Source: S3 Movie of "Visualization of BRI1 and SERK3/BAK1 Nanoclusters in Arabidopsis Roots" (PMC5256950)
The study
The authors image the brassinosteroid hormone receptor BRI1 and its co-receptor SERK3/BAK1 in living Arabidopsis thaliana root epidermal cells, and test how their arrangement at the plasma membrane relates to hormone signalling.

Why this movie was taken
It shows BRI1-GFP in the presence of brassinolide (BL, the hormone ligand; the methods give 1 µM for 1 h). The text suggests the higher-expressing BRI1-GFP line 2, but the caption names neither the line nor any pre-treatment. Single greyscale panel: brightness is GFP fluorescence, reporting the tagged receptor. Variable-angle epifluorescence microscopy lights only a thin layer at the outer cell surface facing the cover slip, in the elongation zone; membrane and compartments just beneath it can both appear. The methods give one frame per 100 ms, so 500 frames are about 50 s. Scale bar 10 µm (pixel 130 nm). The two white arrows are drawn on by the authors; their meaning is not explained.

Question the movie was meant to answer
With hormone present, how is the BRI1-GFP signal distributed at and near the cell surface, and does it change or move over time?

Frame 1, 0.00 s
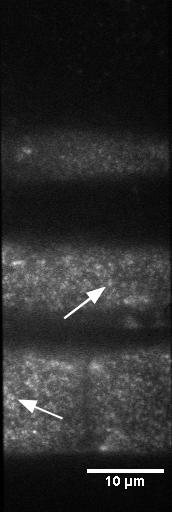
Root epidermal cells in the elongation zone carry BRI1, a receptor kinase that spans the plasma membrane, binds brassinolide with its outer domain and recruits SERK3/BAK1. The two kinases then phosphorylate each other and start the signalling that, in other work, leads to cell-wall loosening and growth. BRI1 is also known to cycle: clathrin-mediated endocytosis carries it to the trans-Golgi network/early endosomes, from which it is recycled or sent to the vacuole, so its surface pattern reflects membrane organisation and traffic together.

Here hormone is already present, and BRI1-GFP is unevenly spread over the outer faces of neighbouring cell files: a dense mosaic of small puncta lies on a fainter continuous signal, which fits receptor clusters among more dispersed receptors. A dark seam across one file probably marks the end wall between two cells; the gaps between files are where cell surfaces curve out of the thin lit layer, which may also explain the dimmer file. Larger, blurred patches, several near cell edges, are probably endosomes or groups of them just under the membrane. A single frame cannot separate these from surface clusters, nor show a hormone effect without an untreated cell; persistence and movement over the coming seconds should help with the first.

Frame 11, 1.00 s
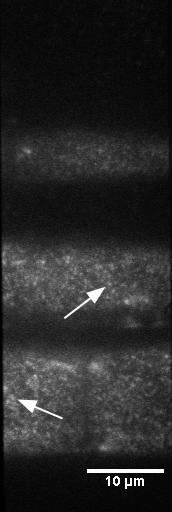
The BRI1 pattern holds for this second, as expected of receptor-rich areas that spread little on this timescale. Successive short averages of the fine mosaic remain closely alike, so most of its small grains are persistent clusters and the frame-to-frame flicker is largely noise. One exception lies in the file crossed by the end wall, where a compact punctum stays steady until about 0.7 s and loses roughly half its excess brightness by 1.0 s without moving sideways. A vesicle or small endosome shifting deeper, scission of an endocytic pit, or bleaching of some of its GFP could each look like this. An elongated spot at one end of the middle file also dims but keeps its place.

The larger blurred patches beside the end wall and along the cell edges barely shift. If they are endosomes, they are tethered or slow ones, since cytoplasmic streaming can carry organelles micrometres in a second; outward-curving membrane is another possibility. BRI1-GFP has already dimmed by about a tenth across the files, which is most simply bleaching.

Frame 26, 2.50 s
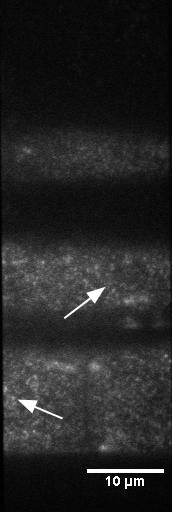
BRI1 clusters keep their arrangement while the whole signal dims. The clearest case is a patch about 2 µm across in the file crossed by the end wall, just above the arrow tip. Its grains sit around a slightly dimmer centre, forming an open ring that is already recognisable in the first second and keeps its form to 2.5 s when short runs of frames are averaged. The apparent shuffling of grains from frame to frame is therefore mostly noise. The patch is wider than a typical single endosome, so it may be several small compartments held together beneath the membrane, or stable surface clusters around a receptor-poor area.

The blurred patches beside the end wall and at the cell edges also hold position, which further weakens the idea of freely streaming endosomes. BRI1-GFP is by now down by about a fifth across the files. Because the loss is widespread, immediate and smooth, bleaching explains it better than endocytosis; in other work BRI1 internalises with or without brassinosteroid (PMC12111011), so receptor loss would not by itself show a hormone response.

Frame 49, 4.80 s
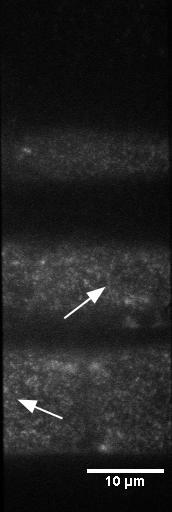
The BRI1-rich areas keep both their positions and most of their internal pattern for another 2.3 s. The patch above the lower arrow remains an open ring of grains around a dimmer centre, changing only slowly as it fades, so it is a stable arrangement over these seconds. Endosomes held together in one spot, or surface clusters bordering a receptor-poor area, still fit equally well.

At the tip of that arrow, a loose group of puncta stays bright until about 3.6 s, then fades by 4.5 s without visibly moving sideways. It loses more signal than the mosaic beyond the end wall, so these receptors may have moved deeper or dispersed, though uneven local bleaching is possible.

The compact spots in the dimmer file and at the end wall's outer edge persist, as expected of tethered compartments. BRI1-GFP keeps dimming broadly, still best explained by bleaching.

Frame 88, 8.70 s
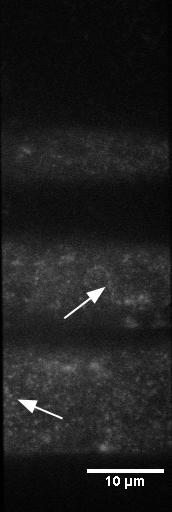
The middle file now carries a large ring of BRI1-GFP, about 3 µm across, at the tip of the upper arrow. It is recognisable by about 5 s and clearest at 7-9 s, a thin granular rim around a dimmer interior, and it does not travel. It is far too wide for one ordinary endosome. The receptor may lie around a rounded organelle pressed against the surface, on a circular bend of the membrane, or in endosomes grouped round something; the receptor marker alone cannot tell these apart.

Elsewhere the receptor-rich areas stay anchored. The surface mosaic loses about 15-18% of its signal in these 3.9 s, while the patches near the middle file's lower edge lose only 6-10% and stand out more. Uneven fading would fit patches that lie slightly deeper, in weaker light, or hold more receptor. The mosaic dims without visible replenishment, as expected if delivery and the limited movement of BRI1 clusters (PMC5383397) cannot offset bleaching within seconds.

The compact spot in the dimmer file weakens abruptly between about 6 and 7 s, and the one at the end wall's outer edge weakens near 7 s, both in place. Small shifts in depth or local bleaching could explain this. The patch above the lower arrow fades gradually.

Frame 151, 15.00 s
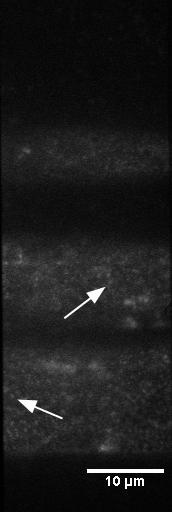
The ring of BRI1-GFP at the upper arrow's tip stays in place but changes its filling. Grains occupy much of its interior at about 10-12 s, and an arched rim is again distinct at 13-15 s. Because the outline keeps its position and width, this fits a lasting feature beneath or within the membrane, with receptor or depth varying inside it, better than chance grouping of grains.

The anchored patches are not inert. The spots near the lower edge of the middle file keep their compact form while everything around them dims, and the spot in the dimmer file brightens slightly at about 12.5 and 15 s. Bleaching alone would not do this, so small shifts in depth or regrouping endosomes are likelier.

At the far end of the middle file, the elongated spot seen since the start brightens by about a third near 11.7 s and extends a short arm, about 1 µm, toward the file's upper edge by 14-15 s. This suggests a tethered compartment joined by a neighbour or tilting into the lit layer; fusion with the membrane is not shown. The surface mosaic is down to about half its starting signal, thinning in place with no flow in one direction.

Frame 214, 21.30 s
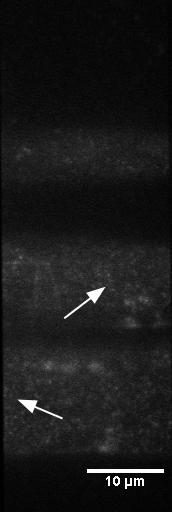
The receptor-rich compartments stay anchored while their contents regroup on a scale of about a micrometre or less. Along the upper edge of the lower-arrow file, the blurred band and its neighbour resolve into three patches, the first growing tighter and locally brighter between about 17 and 21 s with almost no net displacement. A gain against general dimming fits several tethered endosomes shifting slightly in depth or drawing together, and makes a single smooth fold of membrane less likely. The group near the lower edge of the middle file also keeps its place, while the spot in the dimmer file loses much of its contrast between about 16 and 20 s.

The ring at the upper arrow's tip loses its outline by about 18-20 s. Its receptors may have dispersed, or whatever shaped it may have moved away from the surface; fading of a weak rim is also possible.

The spot at the far end of the middle file dims to its weakest near 20 s but never leaves its place, and at 20.7-21.3 s it is clear again with a second punctum beside it. It behaves as a lasting compartment of varying brightness. Surface BRI1-GFP puncta keep thinning in place, with no sign of replenishment.

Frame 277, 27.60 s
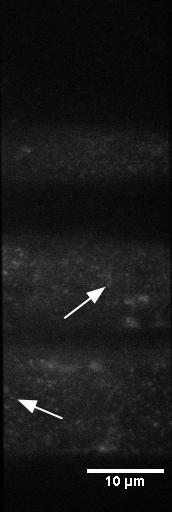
One BRI1-rich compartment first condenses and then loosens, while the rest remain anchored. Along the upper edge of the lower-arrow file, the first of the three patches brightens by about half between 21 and 24 s, then from about 25.5 s spreads into a short row of puncta along the cell edge by 27.6 s. Its summed signal declines only gently, so receptor is rearranged within the site more than lost from it. Brightening cannot come from bleaching; endosomes gathering and then moving apart, or shifting in depth, fit best, although condensing surface clusters could look similar. The middle neighbour grows fainter and the third patch keeps its place and most of its signal.

Two small puncta about 1 µm apart sit just inward of this patch for the whole interval, one brightening and shifting slightly at about 26.5 s. They were already there before the patch loosened, so they did not bud from it at that moment.

In the middle file, the group near the lower edge holds its place as a few distinct spots, and the far-end spot also persists. The surface mosaic still shows no clear replenishment.

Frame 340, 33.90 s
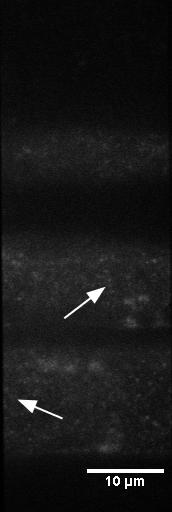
The receptor-rich compartments keep regrouping within confined spots. At the far end of the middle file, the anchored BRI1-GFP spot brightens to its strongest so far at about 29-29.7 s, with its peak displaced roughly 0.7 µm along the cell, and by 31 s it is back at its usual place and weaker. A brief gain against general dimming could be a neighbouring endosome meeting it, the compartment rising into the lit layer, or a passing surface cluster; fusion or secretion is not shown.

Along the upper edge of the lower-arrow file, the first patch remains a loose row of puncta without regaining its former compact peak, beside its fainter middle neighbour and the steadier third patch. The site keeps nearly all the signal it had at 27.6 s, so loosening did not mean that the receptors left. This fits tethered endosomes spread over about 2 µm better than dispersal into the membrane.

The middle file's group near the lower edge holds position, while the dimmer file's spot is weak and diffuse. The surface mosaic remains sparse, without clear replenishment.

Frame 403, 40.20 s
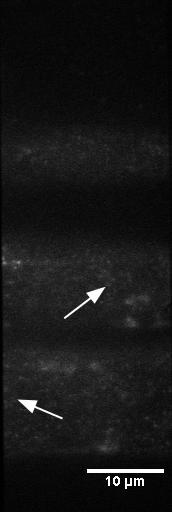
The BRI1-rich compartment at the far end of the middle file stays anchored while its surroundings change. It gains smaller puncta on its inner side at about 36-37 s, is still compact at 38.1 s, and by 39.9-40.2 s is at one of its brightest, with several sharp puncta lying along the cell's length, some at the limit of the view, so these may have come from outside it.

This spot also brightened at around 12 and 29 s. Repeated gains at one fixed place against general dimming make a chance surface cluster unlikely. Probably a tethered compartment is visited by small endosomes, or moves slightly in depth, exposing less-bleached receptor. Repeated clustering at the surface remains possible, and nothing shows fusion or secretion.

Elsewhere, the middle file's group near the lower edge and the patches along the lower-arrow file's upper edge hold position, as tethered compartments would. The surface mosaic stays sparse, so these local gains do not visibly replenish it.

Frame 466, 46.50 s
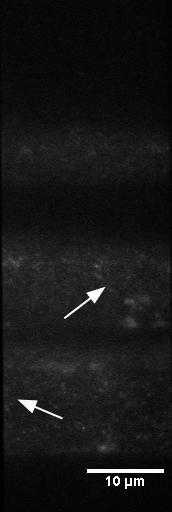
A BRI1-rich spot now makes the clearest movement of the recording. Near the middle file's upper edge, beyond the upper arrow's tip, a spot appears at about 42.2 s, brightens to a peak at 43.2-43.6 s and then moves inward across the cell face, passing through a series of small steps to stop about 1.6 µm away by 45.6 s, where it stays bright to 46.5 s. It averages a little under 1 µm/s, though it is dim and briefly ambiguous near 45.4 s, when another weak spot shows at the starting place. Appearance, a short run and arrest suit a small endosome carried along the cortex, perhaps by actin, and then tethered; they are hard to explain by surface clustering alone. Its origin and any fusion are not shown.

At the far end of the middle file, the anchored spot stays compact until 41.2 s, is weaker by 43-45 s and brighter again by 46 s without leaving its place. The two sites do not brighten in step, so a general change in focus or lighting is unlikely.

The middle file's group near the lower edge and the lower-arrow file's edge patches hold position, with the first two upper-edge patches blurring together again. The surface mosaic is still not visibly replenished.

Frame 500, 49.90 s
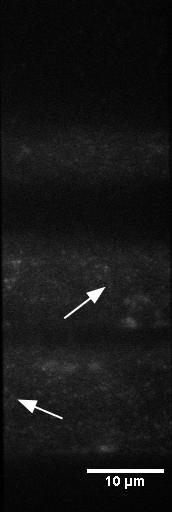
The long-anchored BRI1-rich compartment at the far end of the middle file comes apart as the recording ends. It is one bright punctum at 47.1 s, has a second spot about 2 µm along the cell at 48.2 s, and spreads from 48.9 s; by 49.9 s BRI1-GFP forms two small groups, one near the file's upper edge and one about 2-3 µm further into the cell face. Separation of clustered endosomes is the likeliest cause, but no continuous track links these arrangements.

The spot that had run inward beyond the upper arrow's tip stays fixed to within about 0.1 µm for some 4 s, dimming only in the last half second, as a captured endosome would. Other puncta come and go within 1-2 µm of it.

The anchored patches in the middle and lower-arrow files still hold position, so over 50 s hormone-exposed cells show mostly tethered receptor-rich compartments, with local gains and one short run. The surface mosaic keeps only about a quarter to a third of its starting signal, best explained by bleaching without visible replenishment. None of this can be attributed to brassinolide from this movie alone.

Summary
BRI1, the brassinosteroid receptor kinase, is known to signal from the plasma membrane and cycle through endosomes, so its surface pattern combines membrane organisation with traffic. At 0 s, in hormone-exposed cells, BRI1-GFP formed a dense mosaic of small puncta over a fainter continuous signal, plus larger blurred patches near cell edges and the end wall. The signal dimmed from the first frame, by about a tenth in 1 s, half in roughly 10-15 s and 70-75% by the end, best explained by bleaching; the mosaic thinned in place and kept much of its pattern for seconds. A ring-like patch about 2 µm wide above the lower arrow kept its form for the first 5 s, and a ring about 3 µm wide showed at the upper arrow's tip from about 5 to 17 s. Along the upper edge of the lower-arrow file, one patch condensed at 21-24 s, then spread into puncta by 27.6 s without losing its site. A fixed spot at the far end of the middle file brightened around 12, 29, 36, 40 and 46-47 s and came apart only after 48.9 s. Beyond the upper arrow, a spot ran about 1.6 µm inward at 43.6-45.6 s and stopped. Tethered endosomes, with occasional mobile ones, probably explain most of this; the rings remain unexplained.

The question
The movie answers this partly. With brassinolide present, BRI1-GFP is unevenly distributed: a punctate surface mosaic on a weaker continuous signal, with larger patches, probably just beneath the membrane (clearest at 0 and 4.8 s), and rings (2.5 and 8.7 s). It does change: the mosaic fades in place, patches regroup without travelling (21.3, 27.6 s), anchored spots brighten briefly (29-30, 36-40 s), and one spot makes a short run and stops (43.6-45.6 s). No fusion or clear endocytic event can be followed. Bleaching hides slow receptor loss, and surface clusters cannot be separated from endosomes. The paper's companion movie without brassinolide also shows a punctate mosaic that fades, and a persistent patch of regrouping puncta, so these features do not require added hormone; differences in tissue and brightness prevent a finer comparison.

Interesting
1. Two ring-shaped arrangements, about 2 and 3 µm across, hold their place for seconds. BRI1 may outline an organelle pressed against the surface, a bend in the membrane, or grouped endosomes. The larger ring is fairly certain, its nature is not. Test with a plasma-membrane dye and tonoplast, ER and plastid markers.

2. Most large patches stay anchored for 50 s, and a spot that moves 1.6 µm in about 2 s is then held still for 4 s. Endosomes may be carried and captured at the cortex, perhaps by actin or membrane contact sites. Persistence and the short run are clear; endosomal identity is only probable. Test with FM4-64 or a trans-Golgi marker such as VHA-a1, and with latrunculin B.

3. The patches near the middle file's lower edge keep more of their signal than the mosaic (in one, about three quarters against 25-30%), whereas patches in the lower-arrow file fade almost like the mosaic. This may reflect weaker light at depth, out-of-focus background, more receptor per patch, or exchange with unbleached receptor. Confidence is low. Test by varying illumination angle and laser power, and by photobleaching recovery with and without brassinolide.

